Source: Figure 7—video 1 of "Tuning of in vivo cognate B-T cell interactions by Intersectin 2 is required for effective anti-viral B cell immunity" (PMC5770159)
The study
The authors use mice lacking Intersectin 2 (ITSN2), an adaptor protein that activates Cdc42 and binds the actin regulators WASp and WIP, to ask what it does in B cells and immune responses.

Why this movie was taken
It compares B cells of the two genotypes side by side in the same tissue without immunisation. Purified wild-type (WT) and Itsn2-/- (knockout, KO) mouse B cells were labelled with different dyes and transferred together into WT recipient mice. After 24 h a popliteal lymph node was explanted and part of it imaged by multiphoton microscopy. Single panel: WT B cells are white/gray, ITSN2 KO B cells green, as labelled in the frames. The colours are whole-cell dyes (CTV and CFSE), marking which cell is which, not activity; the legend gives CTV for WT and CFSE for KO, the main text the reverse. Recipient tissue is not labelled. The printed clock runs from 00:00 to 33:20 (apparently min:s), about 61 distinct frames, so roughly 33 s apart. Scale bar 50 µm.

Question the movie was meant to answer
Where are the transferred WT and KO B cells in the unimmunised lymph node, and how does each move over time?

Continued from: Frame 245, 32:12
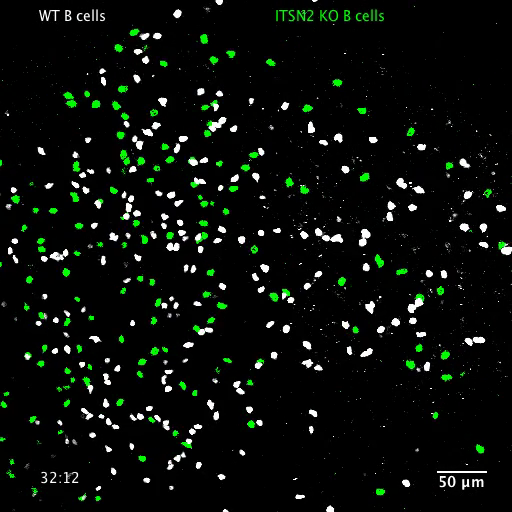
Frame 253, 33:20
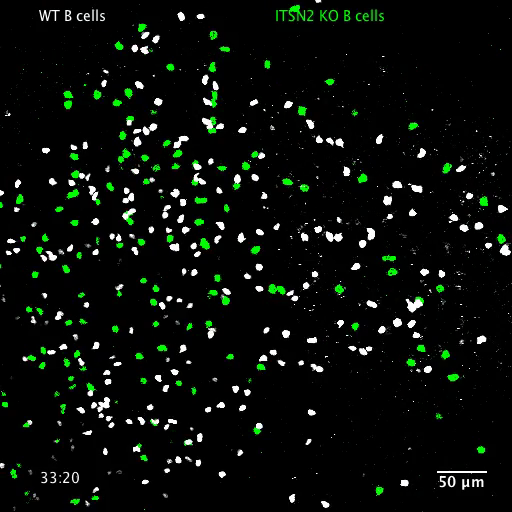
B cells of both genotypes are still searching locally as the recording ends, and a mixed file takes shape. Along the upper inner border of the left-hand group, scattered WT and KO cells line up into a chain roughly 60 µm long, largely within the first half-minute. A shared stromal path would explain this, but earlier files dispersed, so chance alignment remains possible. Above it, a KO cell gains about 10 µm, mostly in that same half-minute, then slows.

In the WT-rich group, two KO cells steadily close from about 25 to 14 µm apart. Nearby KO cells at the left-hand group's inner border form another large profile, probably by overlapping. A KO cell above the gap fades as it moves, probably leaving the imaged depth, while two KO cells and a WT cell near the lower margin barely move.

Over 33 minutes, both genotypes stay motile at the same average in-plane speed, about 5 µm/min, and pause about equally often (about 14-15% of steps below 2 µm/min). ITSN2 is therefore dispensable for basic crawling and for remaining in this tissue without immunisation. The sparse fringe above the left-hand group, which held about three cells at the start and no KO cells, now holds about seventeen, seven of them KO.

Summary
In an unimmunised lymph node, WT and ITSN2 KO B cells crawl independently, alternating runs and pauses. From other work, CXCR5-CXCL13 signalling places naive B cells in follicles, where they search along stroma by actin-based amoeboid motility; stroma and follicle borders are unlabelled here. At 00:00 both genotypes occupy a large left-hand group and a sparser, WT-rich group across a gap, and they stay intermingled to 33:20. Followed cells average about 5 µm/min in plane in each genotype. Fast runs reached about 11 µm/min in WT (around 13:33) and KO cells (around 30:30), and KO cells restarted after pauses (08:28, 13:33). Over several minutes, displacement grows as in a random walk and equally in both. Clumps and files of both genotypes mostly formed and dissolved within minutes, while large KO profiles resolved into separate cells (18:38, 25:25, 27:07), favouring overlap in depth over division. Cells also faded or appeared in place, probably by crossing the imaged depth. The main lasting change is that cells of both genotypes move outward at the left-hand group's upper margin and fill the sparse fringe beyond it.

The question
Answered for movement, partly for position. The movie shows WT and KO B cells sharing the same regions throughout (00:00, 16:57, 33:20). Median track speed is 5.1 µm/min in WT (419 track segments) and 5.0 µm/min in KO (250), with similar turning (about 44° per step), slow-step fraction (15% and 14%) and displacement in 5.6 min (17.3 and 17.8 µm root mean square). In the same kind of explant, B cells whose WIP cannot bind actin slow from 5.2 to 4.4 µm/min [PMC6077251]; no such loss appears here. ITSN2 is therefore not required for presence in the node or for normal basic motility without immunisation, perhaps because other Cdc42 activators suffice, which this movie does not test. KO cells make up roughly 45% of labelled cells in the upper part of the left-hand group, 38% in its lower part and 28% in the WT-rich group. Without the input ratio, landmarks or more nodes, this regional difference cannot show a homing defect or confirm follicular position. All values are in plane, from one explant, and tracks break where cells touch or leave the imaged depth.

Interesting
1. The left-hand group's upper fringe fills: about three cells lie there at 00:00, all WT, and about seventeen at 33:20, seven of them KO. Tracks cross into it more often than out of it (15 against 3), and other cells enter from depth or the field edge. Simple tissue drift is unlikely: fast cells carry the outward shift, slow cells there do not, and small fixed specks drift a few micrometres the opposite way. The increase and the crawling are fairly certain; what biases it, perhaps a chemokine or a stromal path, is not. Test with labelled stroma and three-dimensional tracking.

2. An isolated KO cell near the lower margin stays within about 15 µm for the whole movie, round in shape. This is not a KO effect: a WT cell at the upper side of the WT-rich group apparently stays within about 5 µm of one spot throughout. Either cell could be unhealthy, held by another cell, or in poorly supportive tissue. Test with viability dyes, macrophage labels and many nodes.

3. A mixed WT-KO column stands along the upper inner border at 33:20, close to where cells had already stacked at 25:25. A stromal or vessel path is plausible but low confidence, as other files dispersed. Test by imaging reticular stroma and vessels with longer tracking.

